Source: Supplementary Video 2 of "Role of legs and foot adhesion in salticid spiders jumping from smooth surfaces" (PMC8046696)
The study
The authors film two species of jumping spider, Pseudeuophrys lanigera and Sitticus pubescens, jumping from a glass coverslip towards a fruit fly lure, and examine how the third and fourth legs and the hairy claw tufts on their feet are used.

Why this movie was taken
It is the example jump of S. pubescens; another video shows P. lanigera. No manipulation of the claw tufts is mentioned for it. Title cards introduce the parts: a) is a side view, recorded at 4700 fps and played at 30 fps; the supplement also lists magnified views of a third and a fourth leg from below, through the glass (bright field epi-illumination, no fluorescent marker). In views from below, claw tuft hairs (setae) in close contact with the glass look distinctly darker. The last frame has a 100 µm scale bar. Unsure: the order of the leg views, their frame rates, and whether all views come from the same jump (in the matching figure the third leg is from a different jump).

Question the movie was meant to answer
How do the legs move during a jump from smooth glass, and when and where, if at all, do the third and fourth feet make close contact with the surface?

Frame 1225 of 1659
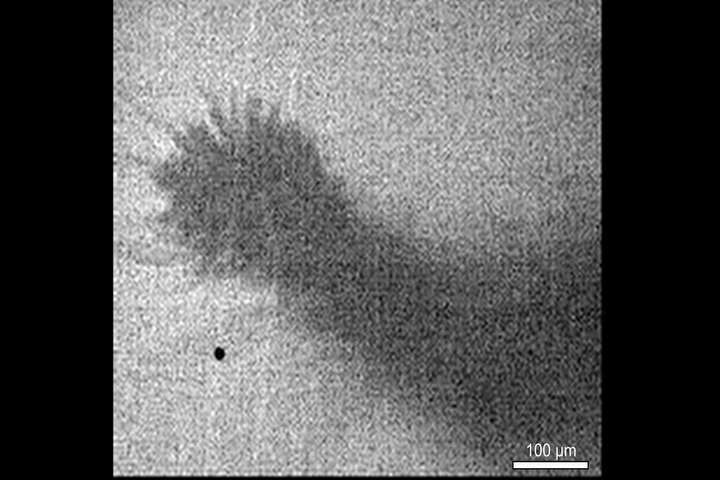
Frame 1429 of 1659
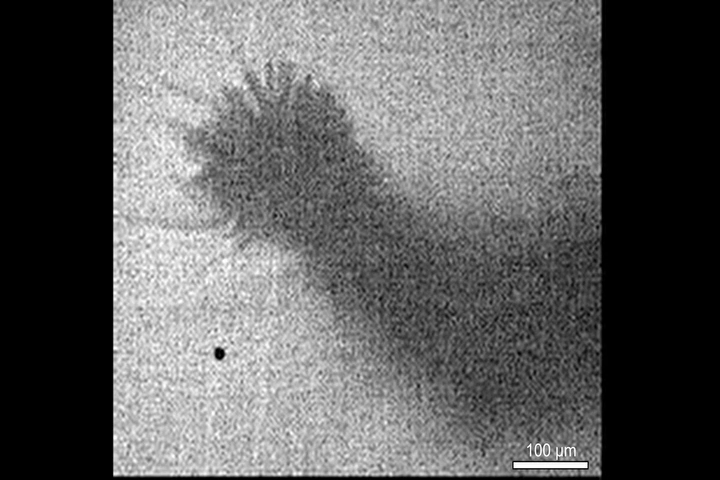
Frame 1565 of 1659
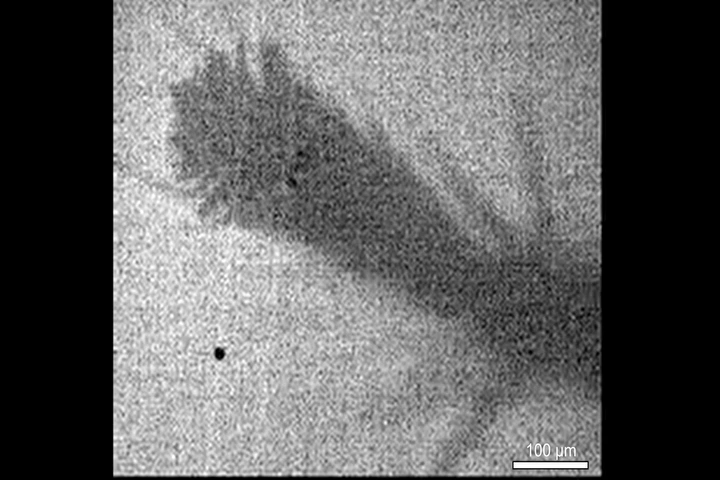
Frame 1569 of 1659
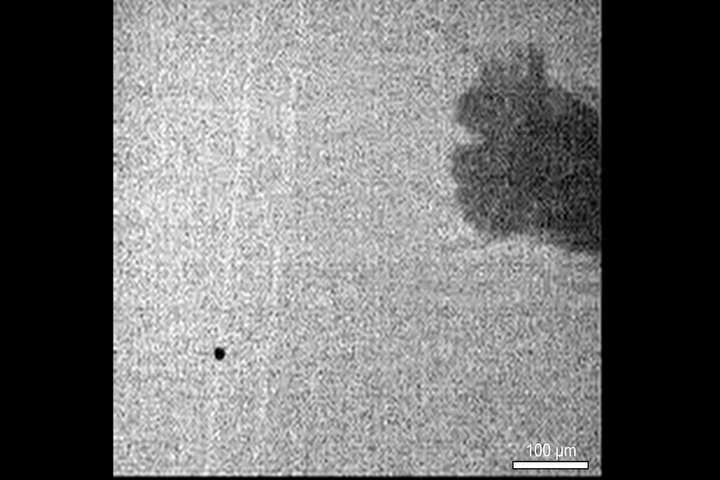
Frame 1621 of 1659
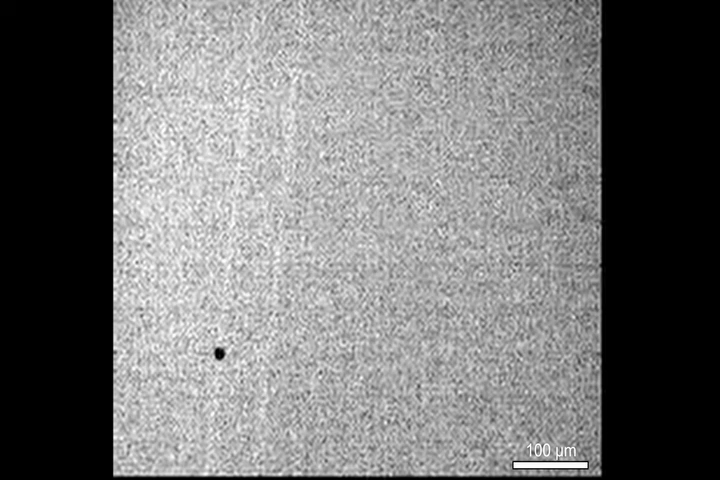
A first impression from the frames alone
Aligned on fourth-foot release, foot creep matches foreleg raising and setal contact matches the trunk's first creep. Frames and earlier notes: the near fourth foot leaves at about frame 430-434 in the side view and about 1566-1567 from below, an offset of about 1133. With that offset, the foot's 60 µm sideways creep (1225-1429) falls on foreleg and second-leg raising (about 92-296). The following still period falls on the trunk's still period. The outward fan shift with the first dark spots (about 1500-1525) falls on the trunk's slow 0.3 mm advance (about 372-391). Inference: these may be two views of one jump. If so, lifting the front legs shifts load or torque onto the hind feet and drags a lightly touching tuft sideways, and close contact starts with leg extension rather than with crouching. The match could be coincidence if jumps have stereotyped timing or if the clips were cut to similar lengths.

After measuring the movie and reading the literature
Spider's hind foot drifts forward before one jump
In one filmed jump, while the spider raised its front legs and before it pushed off, its right hind foot drifted about 60 µm forward and outward over the glass, then slipped back as the push began, when its foot hairs first came visibly into close contact.

Untested first: why the foot moves. No forces, joint angles or further intact S. pubescens jumps are available, and the one other S. pubescens jump measured went the opposite way. Forward creep of the fourth foot was seen in 2 of 3 jumps.

The first reader suspected that the side view and fourth-foot view show one jump. They do. I tracked the near fourth foot separately in each. The horizontal traces overlie, with the same plateau, second creep and backward slip: position r = 0.99 at an offset of 1132 frames, RMS difference 5 µm; using pre-push frames alone the match is looser, r = 0.79-0.85. Flicker at 100.2 Hz supports true 4700 fps timing from below. The paper says the cameras were synchronised and flags only the third-leg recordings as another jump, so this is not new.

The creep is real in this jump. The foot moves about 45 µm forward and 40 µm outward while the mark on the glass stays put. By eye, no dark setae show in this period, but my automatic count was too noisy to prove absence. Meanwhile the trunk moves back and up by roughly 50 µm, so foot and body draw together. The foot speeds up at about -55 ms, just after the foreleg clearly begins to rise. But it drifts before that, pauses during the lift, and creeps again at -20 to -12 ms when the foreleg is almost up. Timing is associated; causation is inferred.

The contact claim needs correcting. The trunk begins forward motion at about -22 ms. The first spot appears at about -10.5 ms and a cluster by about -8 ms (by eye), when the foot is already slipping backward. Contact goes with the backward push of leg extension, not the trunk's first creep, as the paper reports.

Generality is weak. P. lanigera shows about 22 µm of forward creep, with a similar shift in Fig. 1 A-C. With third-leg tufts ablated, an S. pubescens fourth foot drifts backward about 40 µm. Both are 1-2 px measurements. The third foot in view b, another jump, hardly moves before acceleration.

What remains is modest. The paper dates the start of third- and fourth-leg movement to about -11 ms on average, yet here the fourth foot had already moved some 60-75 µm, visible but unremarked in Fig. 3 A-B. Postural re-setting is the likeliest reading; active drawing-in and passive drag cannot be separated. Two searches and passages of the peacock-spider paper gave no earlier description, but the search was small.

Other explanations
Rivals overlap, so the figures do not sum to one.
1. Active drawing-in of the fourth leg, independent of foreleg lift (about 35%). For: foot forward as trunk goes back; second creep at -20 to -12 ms after the forelegs are nearly up. Against: the speed-up at -57 to -53 ms follows foreleg onset closely. Untested: joint angles.
2. Slow drift of a poorly gripping foot with coincidental timing (about 25%). For: already drifting at the first frame; opposite direction in Video 3b. Against: smaller forward creep in P. lanigera.
3. Stage or camera drift (under 1%): glass mark and one speck are fixed.
4. Different jumps with stereotyped timing (about 2%): would not reproduce the same plateaus and slip; Fig. 3 flags only the third leg as another jump.
5. Tarsus rolling or tuft deforming rather than sliding (about 15% as a major contributor): no contacts are resolved before the push, so sliding is judged from the outline, which keeps its shape (match 0.98-1.0).

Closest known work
Nearest: PMC8046696 (opened, the source): same jump; reports backward sliding of fourth feet during the push, and backward/inward slipping of P. lanigera third legs before visible contact in 3 jumps. Left as new: creep that is forward and outward, in the fourth leg, 60-12 ms before take-off, in one intact S. pubescens jump plus a smaller shift in one P. lanigera jump. PMC11883279 (opened at passages): peacock spiders raise and wave the first two leg pairs while lowering the abdomen before the jump; no foot creep in the passages read. Seen only as search openings: PMC11852473 (load-dependent heel-pad contact in jumping mantises) and PMC5940701 (Phidippus jump kinematics).

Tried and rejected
Early template tracks in view c locked horizontally because the template included the black border; discarded. Checks stopped with errors; only the flicker and dot-size results of a check are used. Side-view tracks of abdomen and knee are unreliable and unused; eye and leg-base tracks are used only before about -9 ms. Dark-pixel counting of contact spots failed on visible spots, so it is not used as evidence. Right third foot from below (a different jump): only about 3 px horizontally and 3-4 px vertically before acceleration; this does not repeat the creep in another leg. Vertical scale in view c is approximate because pixels are not square (dot 11 x 13 px). Side-view creep in Videos 1 and 3b is only 1-2 px, and no fixed-speck control was run in those movies.

